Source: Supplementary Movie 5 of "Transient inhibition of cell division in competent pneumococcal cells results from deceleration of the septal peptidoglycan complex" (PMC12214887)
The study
The authors use live fluorescence microscopy of Streptococcus pneumoniae to ask how cell division is controlled during competence, a temporary state in which the cells take up DNA. They film tagged proteins of the division and cell wall synthesis machineries in competent and non-competent cells.

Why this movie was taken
It is part of the basic description of FtsW, an enzyme that builds septal peptidoglycan (cell wall at the division site). Strain R4728 makes FtsW fused to mNeonGreen from its native locus; brighter signal means more FtsW. Cells were grown in C+Y medium to early exponential phase; no competence peptide is mentioned for this movie. Imaging is apparently TIRF, of cells lying flat on agarose at 37 °C. Left: the image sequence, one frame every 3 s, clock 0 to 237 s. Middle: a still average projection of the sequence. Right: a still kymograph (position across, time downwards) of the particle targeted by the arrow; a small white cursor marks the current time. Scale bar 1 µm.

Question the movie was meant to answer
How does the FtsW signal behave at the division site over about four minutes?

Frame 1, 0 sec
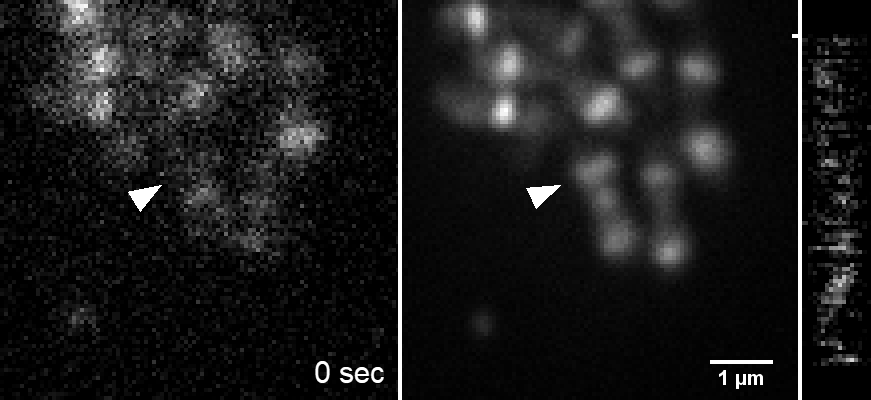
The pneumococcus, an ovoid bacterium, divides by building a cross-wall at mid-cell. FtsZ filaments mark the site and recruit the divisome, in which FtsW, a multi-pass membrane protein, polymerises lipid II into glycan strands while its partner PBP2x crosslinks them into septal peptidoglycan. Earlier work in this species showed FtsW and PBP2x moving together around the septum at a speed that depends on wall synthesis rather than on FtsZ treadmilling. In cells lying flat, TIRF lights only the side of the ring nearest the glass, so a circling FtsW molecule or cluster should cross a short band and then leave view. The movie asks whether FtsW here sits still, exchanges or travels.

At 0 s, FtsW is concentrated in separate patches of unequal brightness, as expected of division sites that differ in FtsW content, although tilt and depth in the TIRF field could also contribute. Cell outlines are not visible. The arrowed site holds only faint, grainy signal now, yet the average shows a short band there, so FtsW occupies this site over the four minutes. A single frame cannot reveal movement; the precomputed kymograph hints at intermittent signal, stronger and perhaps slanted late on, which the coming frames must test.

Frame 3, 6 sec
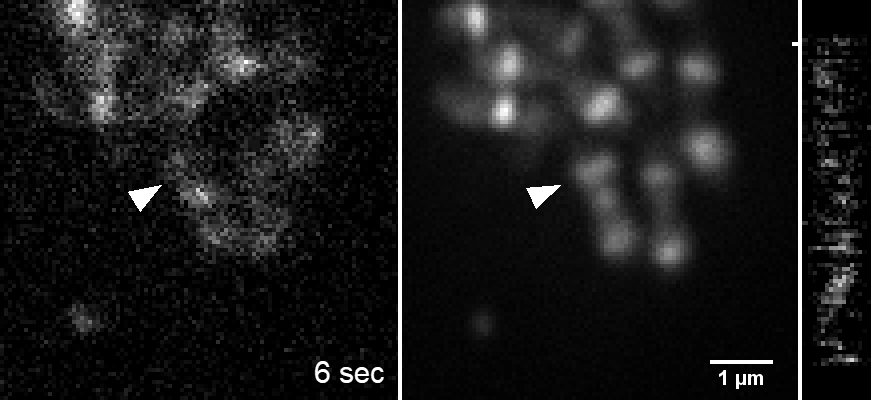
FtsW stays concentrated at the same division sites over these 6 s, with no displacement I would call directed travel. The patches keep their positions while their brightness fluctuates from frame to frame. At the arrowed site, diffuse signal is stronger at 3 s than at 0 s. By 6 s it has thinned to a weak patch beside the arrow, with a brighter one at the neighbouring site, so this is flicker rather than lasting recruitment.

That fits the expected pace. In earlier work pneumococcal FtsW moved at roughly 20 nm/s, so a synthesising molecule would advance only about 0.1 µm in 6 s, too little to separate from noise this grainy. Faint haze between the patches, clearest around the cells at the upper left, probably includes FtsW diffusing in the membrane outside the septa, though out-of-focus light could add to it. Exchange between this pool and the septum could cause some flicker, as could photon noise.

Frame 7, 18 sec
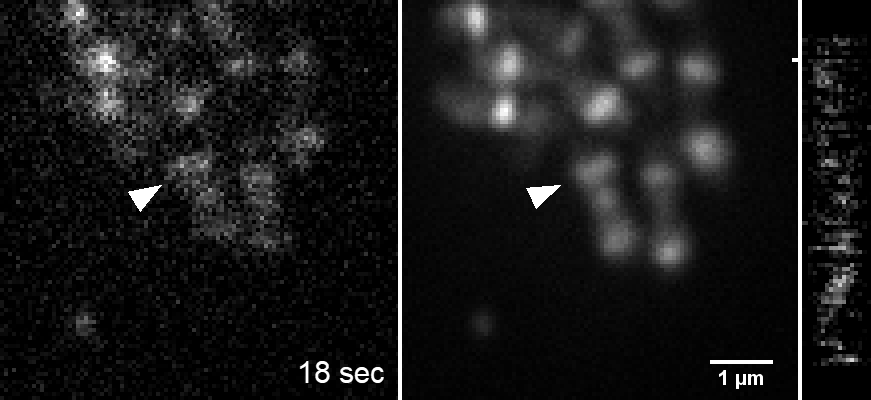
FtsW keeps to the same division sites through these 12 s, but the amount visible at each one rises and falls independently. At the arrowed septum it stays weak from 6 to 15 s. At 18 s, faint signal spans a short band about 0.6 µm across, in line with the band in the average. Because the band appears across its width in a single frame, it looks more like several FtsW molecules spread along the near side of the ring than one cluster crossing it. One frame does not establish recruitment.

The neighbouring septum, brightest at 6 s, has dimmed, and between 15 and 18 s one upper-left site brightens while the far-right site fades. Such opposite changes argue against focus drift alone; molecules entering and leaving the lit part of the ring, exchange with the membrane pool and photon noise all remain possible. At 20 nm/s, FtsW would now have covered about 0.24 µm, yet I can follow no particle that does so.

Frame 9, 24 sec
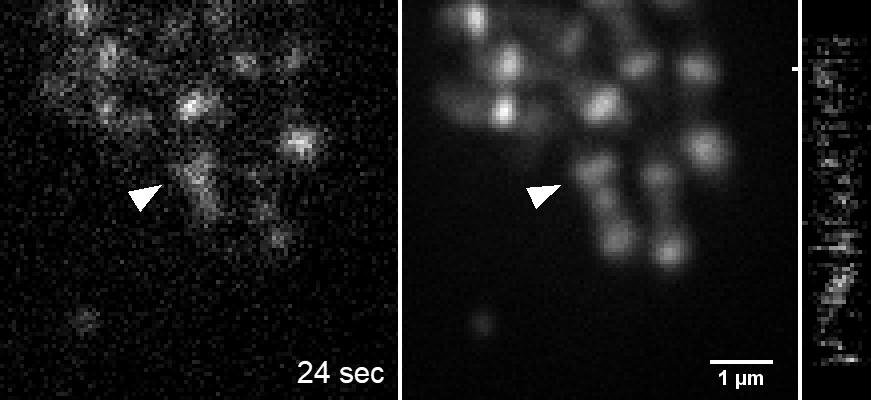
FtsW remains confined to the same division sites, and its signal there rises and falls reversibly within seconds. The far-right septum, faint at 18 s, is bright again by 21 s and stays so at 24 s. The septum above the arrowed one also brightens, while the upper-left sites dim. The far-right recovery argues against bleaching alone as the cause of its earlier drop; FtsW probably enters and leaves the lit part of the ring, though noise and small tilts could contribute.

At the arrowed septum, FtsW stays on after the cross-band of 18 s: the signal narrows slightly at 21 s and is stronger and again about 0.6 µm wide at 24 s. It now merges with the neighbouring site along the chain into a stretch about 1 µm long. That stretch is too long and sudden for synthesis-driven travel near 20 nm/s, and it does not follow the septal band. It is probably two FtsW sites blurring together, perhaps with some enzyme diffusing in the membrane between them. No steady crossing of the septum is evident yet.

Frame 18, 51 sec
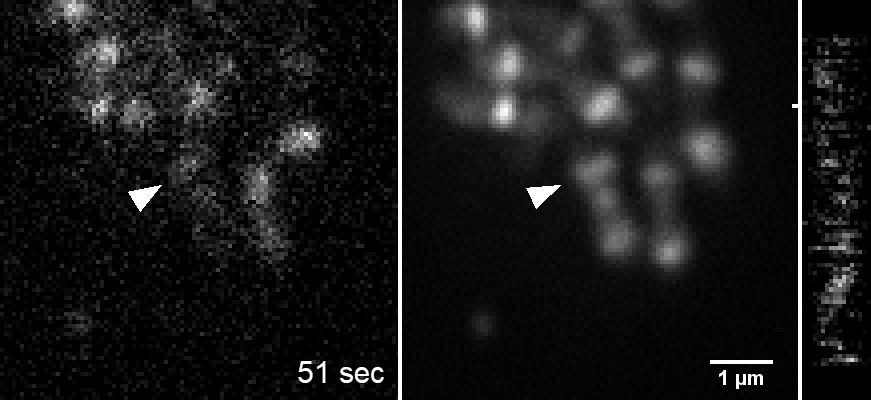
FtsW occupies the arrowed septum through the first part of these 27 s, then thins. Signal stays on the septum at 27 and 30 s, when it again lies as a slanted band about 0.6 µm or more long, so the appearance at 18 s was the start of roughly 20 s of occupancy rather than an isolated flash. FtsW then condenses into a brighter spot toward the far end at 33 s, fades by 42 s and is a weak patch nearer the arrow at 51 s. Its centre wanders back and forth without a lasting direction, so this is not steady travel at the roughly 20 nm/s known from earlier work. Several FtsW molecules held around the lit arc, with exchange among them, would look like this.

At 30 s the 1 µm stretch of 24 s resolves into separate patches matching the average, which supports blurring of neighbouring sites.

The septum above is dim from 27 to 39 s, recovers at 42 to 48 s and dips again, while a site in the adjacent chain brightens abruptly at 51 s. FtsW probably exchanges or moves in and out of the TIRF field, but photon noise and small tilts remain possible.

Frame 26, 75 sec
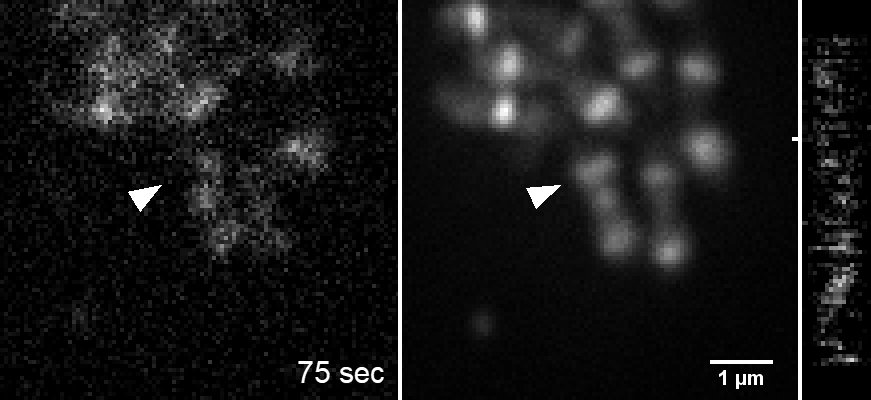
FtsW keeps the same division sites during these 24 s, and the share of its signal lying outside them does not clearly change. At 60 s the arrowed septum is faint while a broad patch lies on the next site along the chain, spreading toward the chain's end. At 63 s signal runs along the chain, and by 75 s it breaks into separate patches again. FtsW is known to diffuse in the membrane as well as bind septa in this species (PMC6386697), so a mobile pool may add to this stretch, but overlap of close sites is enough to explain it. Upper-left sites go from compact and bright at 63 s to hazy at 75 s, which may be turnover or a change in TIRF depth.

At the arrowed septum, a short cross-band returns at 66 s, is faint at 72 s, and leaves a small spot at its far end at 75 s. With no continuous intermediate positions so far, this is not yet evidence of travel. The brightening in the adjacent chain at 51 s was gone by 54 s, so it was not sustained recruitment.

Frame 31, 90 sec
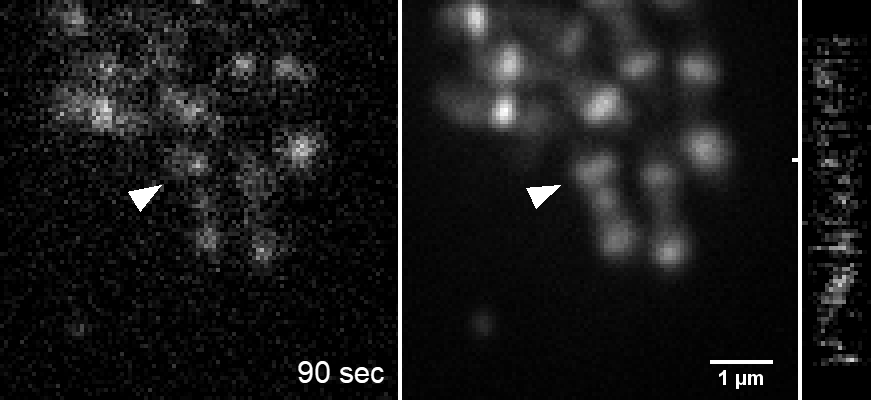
FtsW at the arrowed septum probably begins a slow shift along the ring, from the far end of the band toward the arrow end. The small spot noted at 75 s is still present at 78 s, slightly farther in, thins to weak signal at 81 and 84 s about 0.1 µm farther along, and is too diffuse to place well at 87 s. At 90 s the short cross-band returns, with its brightest part roughly 0.18 µm nearer the arrow end than the 75 s spot. That is about 12 nm/s, slower than the average of roughly 22 nm/s measured for PBP2x, with which FtsW shares its velocity, but within its wide spread (PMC6386697). FtsW carried along by wall synthesis would fit. The signal from 81 to 87 s is close to noise, so different molecules binding in turn could also give this shift.

Other septa stay in place as their FtsW signal varies: the far-right site peaks at 81 s, while the septum above the arrowed one shrinks to a compact spot at 87 s and spreads at 90 s. Sites thus outlast individual bright spots, probably through FtsW turnover or movement within the ring.

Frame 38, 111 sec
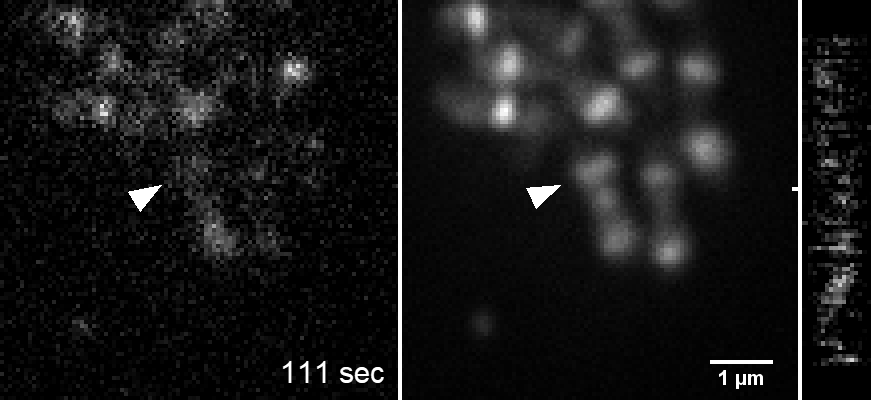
FtsW at the arrowed septum is seen progressively nearer the arrow end, which continues the slow shift noted at 90 s. The cross-band of 90 s becomes a patch near mid-band at 93 s, then weak signal that also runs along the chain at 96 and 99 s. From 102 to 108 s a small spot sits at the end nearest the arrow, and by 111 s only faint haze remains. From 75 to 105 s this adds up to roughly 0.4 µm at about 12 nm/s, most of the width of the lit arc, so slow directed travel of FtsW is plausible. Because the signal between 93 and 99 s is diffuse, I cannot say that one cluster crossed from end to end; separate molecules entering the lit arc, or binding from the membrane pool in succession, remain possible. The loss at the arrow end fits FtsW rounding the ring out of the TIRF field, but also detachment or bleaching.

Neighbouring septa change more persistently. The septum at the chain's end is brighter from 99 s and peaks at 108 s. The far-right site fades from 105 s and is almost lost at 111 s, while the site above it holds a compact bright spot from 105 s onward. This spot moves less than about 0.1 µm, so slow travel and standing still cannot be separated. The far-right site recovered from an earlier dip, so its fading need not mean FtsW has left that septum.

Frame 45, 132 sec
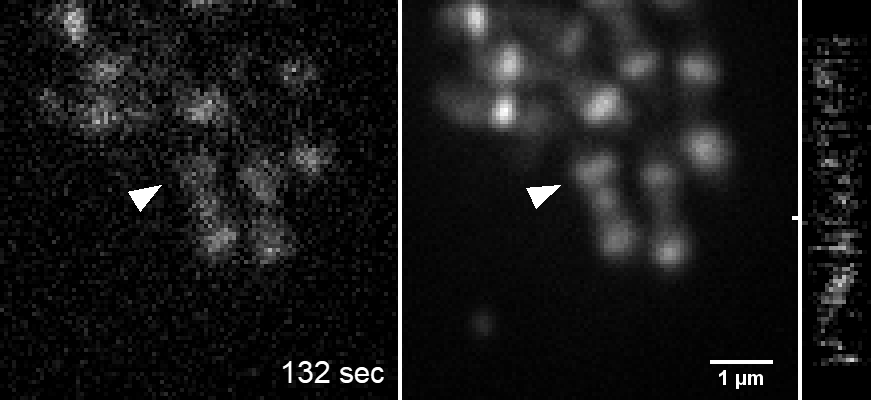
FtsW at the arrowed septum again occupies the end nearest the arrow only briefly. A weak patch at 114 s becomes a compact spot at 117 and 120 s, then spreads into faint haze by 126 s. This is the end held from 102 to 108 s. At about 20 nm/s, a cluster would have moved roughly 0.2 µm between these two episodes, so they probably represent either a new arrival or FtsW that paused there and was lost in noise at 111 s. By 132 s, weak signal runs along the chain, probably combining membrane FtsW with blurred neighbouring sites.

FtsW has not left the far-right septum: its signal returns by 120 s, dips at 129 s and is clear at 132 s. The compact spot at the site above dips at 114 s, returns through 120 s, then weakens, consistent with turnover or movement out of the lit arc. In the adjacent chain, both sites stay visible from 126 to 132 s, longer than the flash at 51 s, though still too briefly to establish recruitment.

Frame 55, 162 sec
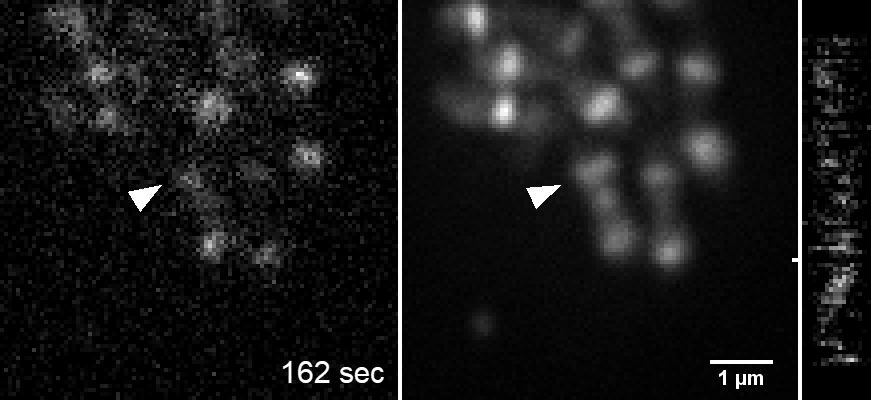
FtsW occupies the arrowed septum more strongly now, in repeated bursts at the arrow end. The site is faint at 138 s, and a hazy patch returns at 141 s. FtsW forms a bright spot at the arrow end at 144 s, weakens at 147 s, peaks as the brightest compact spot so far at 153 s, broadens and dims at 156 s, and is weak at 162 s. From 144 to 162 s its centre shifts by no more than about 0.1 µm and in no lasting direction, against roughly 0.36 µm expected at 20 nm/s. Unlike the slow shift from 75 to 105 s, this shows no travel. FtsW may have been held there without synthesising, or different molecules may have come and gone at one spot. Motion at the edge of the lit arc would also be foreshortened.

The septum directly above retains FtsW throughout, so the arrowed site's swing is not simply field-wide focus drift. The far-right septum fades at 141 s but is bright from 153 to 162 s, and the site above it brightens sharply at 162 s, again showing independent fluctuations.

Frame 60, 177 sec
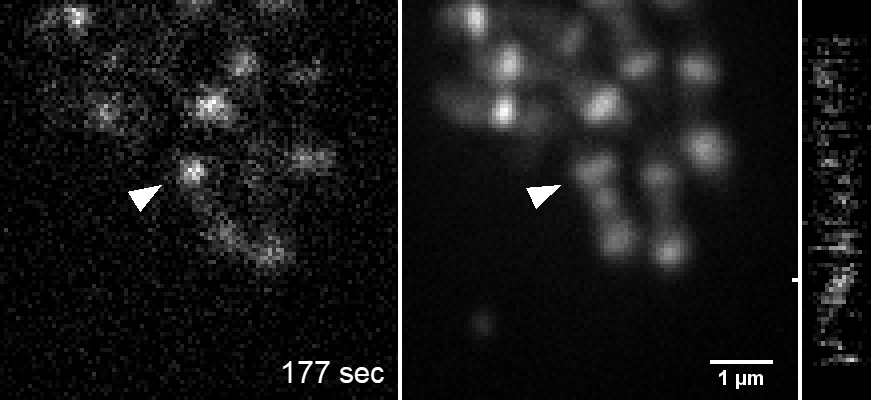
FtsW now holds a spot at the arrowed septum for several consecutive frames, one of its longest followable appearances so far. After weak signal at 162 s, a hazy patch about 0.6 µm wide covers the band at 165 s. From 168 s the signal gathers toward the arrow end, broadens at 171 s, then condenses into a compact spot at 174 s that is brightest at 177 s. Its centre moves less than about 0.1 µm from 168 to 177 s. Synthesis-driven movement near 20 nm/s would give about 0.18 µm, so retention or slow, foreshortened motion near the edge of the lit arc is likelier than a clear crossing. The kymograph's slanted streak has begun and continues below the cursor, so the next frames are the real test.

The brightening above the far-right septum at 162 s had gone by 168 s, and the far-right septum itself spreads and dims at 177 s. FtsW at the arrowed septum brightens as it does so, which again suggests local turnover or movement rather than a shared focus change.

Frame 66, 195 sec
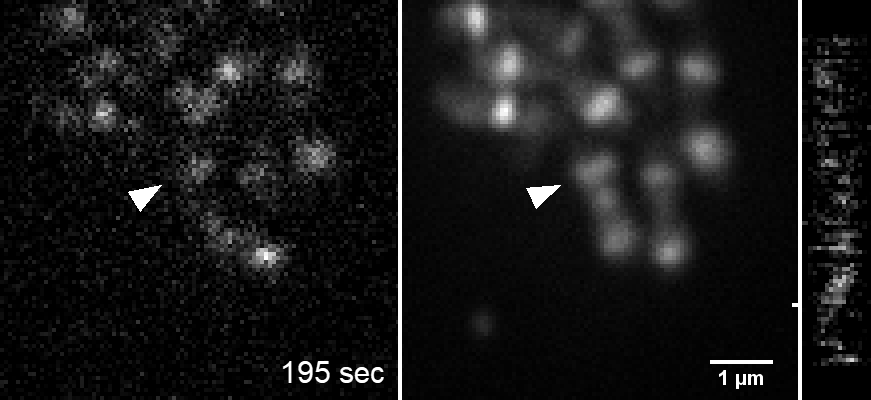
FtsW at the arrowed septum now gives its best evidence of directed movement so far. The compact spot present at 177 and 180 s stays traceable in every frame: its centre moves away from the arrow end by roughly 0.15 µm by 189 s, then stalls or shifts slightly back as it dims by 195 s. The kymograph's streak slants in one direction through this period and weakens near the cursor, which tips the balance from the retention I favoured at 177 s toward slow travel. About 12 nm/s up to 189 s matches the pace of the weaker shift from 75 to 105 s, but in the opposite direction along the septum, and would be near the known synthesis-driven pace, so a small group of FtsW may be moving while building wall. The shift is several times larger than the roughly 0.03 µm scatter of the spot before it moved. It does not yet span the band, however, and at 186 s the signal also broadens, so different molecules may contribute.

Elsewhere, FtsW at the chain's far end brightens by 192 s and remains bright, while the septum above the arrowed one spreads and dims, again suggesting local turnover.

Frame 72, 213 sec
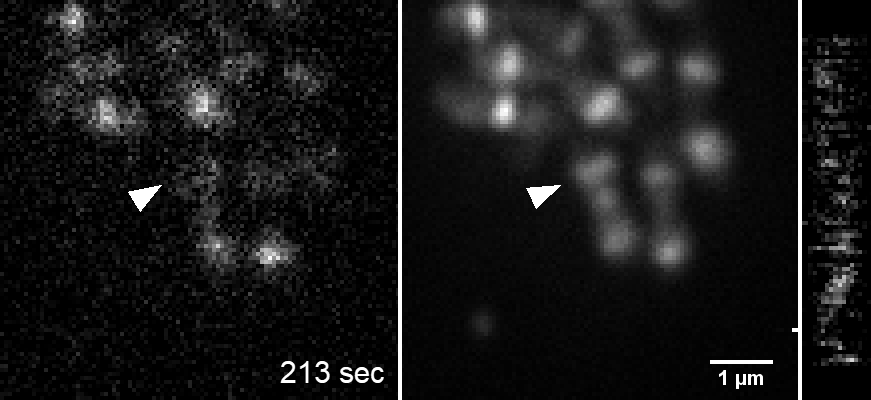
FtsW at the arrowed septum is next seen farther along the band, which strengthens the case for slow directed travel. The spot lay near mid-band at 195 s, broadens at 198 s and splits into two weak patches at 201 s; one of these lies on the course of the spot, the other at the arrow end. From 204 to 210 s, a small, dimming spot sits toward the far end, 0.15 to 0.2 µm beyond the 195 s position, and only weak haze is left there at 213 s. Counting from 174 s, this makes nearly 0.4 µm in 36 s, or about 10 nm/s, plausible for FtsW drawn along by synthesis and foreshortened as it rounds the ring out of the lit arc. The kymograph's weak continuation fits, but the faint signal at 198–201 s means that other molecules may have taken over part of the run, and detachment or bleaching could also explain the loss.

Two neighbouring sites at the chain's far end are bright from 201 s. The brighter has held two to three times its first-minute signal since about 189 s, although the field as a whole has dimmed. That points to lasting FtsW recruitment there, whereas the septum above flares only at 213 s.

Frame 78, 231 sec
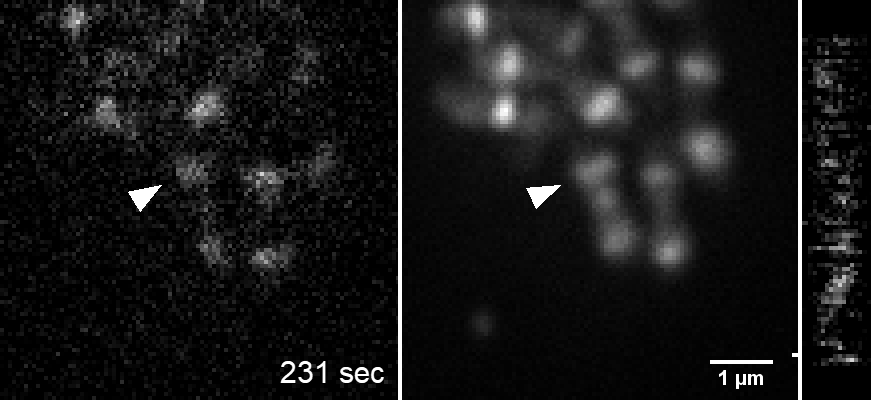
FtsW returns to the arrowed septum after the far-end spot dimmed, and now seems to travel back toward the arrow end. Only weak signal running along the chain is visible at 216 s and a faint patch at 219 s. A small spot forms in the far half of the band at 222 s, lies near mid-band at 225 s, is almost lost at 228 s, and FtsW signal is next seen at 231 s about 0.2 µm nearer the arrow end than at 222 s. That direction is opposite to the slow run of 174–210 s, and the pace of about 25 nm/s is close to the known synthesis-driven one. Because it rests on a few dim frames with a gap, separate molecules binding from the membrane remain possible.

At the chain's far end, one FtsW site stays bright until 222 s and then weakens, after more than half a minute of strong occupancy, while its partner dips at 216 s, peaks at 228 s and dims again. The septum above dips at 216 s but keeps clear FtsW signal from 219 to 231 s. Each septum thus persists while its visible FtsW fluctuates independently.

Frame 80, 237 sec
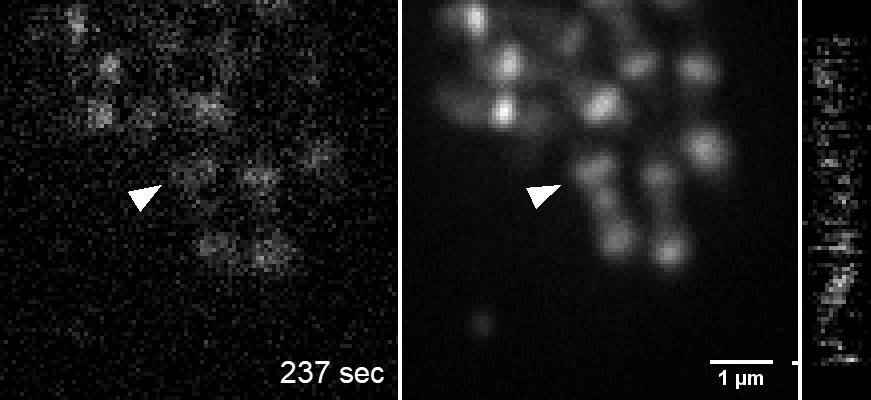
FtsW at the arrowed septum continues briefly toward the arrow end before it disperses. Its signal sharpens into a compact spot at 234 s, about 0.06 µm nearer the arrow end than at 231 s, then spreads by 237 s into a weak band across the septum. That step fits the return movement I raised at 231 s: from 219 to 234 s the signal shifts by almost 0.3 µm at about 20 nm/s. The run is short and has a gap at 228 s, so separate molecules arriving and leaving are not excluded.

Several nearby septa also become hazier at 237 s, so a small focus change may contribute, although the far-right site brightens slightly and an upper-left site, lost at 231 s, stays visible from 234 s.

Over four minutes, FtsW sites persist while their visible enzyme fluctuates within seconds. The best candidate for directed motion is still the slow run of roughly 10 nm/s from 174 to 210 s, matching the kymograph's slanted streak. Weaker runs in the opposite direction, at 75–105 s and 219–234 s, suggest that FtsW travels both ways along this septum. This is compatible with synthesis-driven travel, but the movie does not test whether wall synthesis drives it.

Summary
In the pneumococcus, FtsZ and the divisome mark mid-cell, where FtsW polymerises lipid II into glycan strands for the cross-wall. Over 237 s, FtsW-mNeonGreen kept appearing at the same division sites, while the amount visible at each rose and fell within seconds. Neighbouring septa fluctuated independently: the far-right site was nearly lost at 111 s and clear again at 132 s.

At the arrowed septum, FtsW occupied the band from 18 to 39 s without lasting direction. A weak spot then shifted from the far end to the arrow end from 75 to 105 s, about 0.4 µm at 12 nm/s. After bursts at the arrow end at 117–120 and 144–156 s, a brighter spot moved the other way from 174 to 210 s, nearly 0.4 µm at about 10 nm/s. A short return run followed at 219–234 s, about 20 nm/s. 

There was also slower change. FtsW signal at the site just beyond the arrowed one fell by more than half, while it rose at the chain's end and roughly doubled at the end of the adjacent chain, although the field dimmed by about 30%. The system therefore probably combines stable sites, enzyme moving both ways within them, local turnover and slower redistribution between sites. Noise, bleaching and shifts in TIRF depth also contribute; a slow drift of the field, roughly 0.15 µm in all, is too small to make the runs.

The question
The movie answers it in large part. FtsW signal stays confined to persistent division sites yet is discontinuous within them; compare 0, 51, 111, 195 and 237 s. At the arrowed septum its position shifts in an orderly way, in both directions. The best evidence is the spot at 174–210 s and the kymograph's slanted streak; the runs at 75–105 and 219–234 s are fainter. The companion movie of PBP2x, its partner, shows similar back-and-forth runs, at roughly 10–25 nm/s. Earlier work measured 21.9 ± 12.8 nm/s for PBP2x and the same velocity for FtsW (PMC6386697); foreshortening around the ring could lower the slower values seen here. Faint stretches at 81–87, 93–99, 198–201 and 228 s mean that different molecules may share a run. One septum cannot show whether all FtsW moves, or whether wall synthesis drives it.

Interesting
1. A small FtsW site lies between the arrowed band and another broad site, about 0.5–0.6 µm from each. Its signal fell by more than half over the movie, while the arrowed band kept its signal and the other flanking site gained. This could be a nearly closed parental septum handing over to new daughter equators; FtsW is known to move there late in division (PMC6386697). Confidence is low to moderate, because outlines are missing and bleaching or tilt could contribute. Longer two-colour imaging with FtsZ and a membrane or wall label would test it.

2. FtsW spots often stayed near the arrow end, scarcely shifting (102–108, 144–162, 168–177 s), between runs. They could be non-synthesising, paused enzyme, or moving enzyme foreshortened at the ring's edge. Confidence is low to moderate. Single-molecule tracking in upright cells, with and without a wall-synthesis inhibitor, would separate these.

3. Septa changed independently, as when the arrowed site brightened and the far-right site dimmed at 177 s; across the field, short-term changes at different sites were on average uncorrelated. Each septum may exchange FtsW with its local membrane pool. Confidence is moderate for independence, low for exchange. Photobleaching single septa and measuring recovery, with fixed-cell controls for noise, would test it.

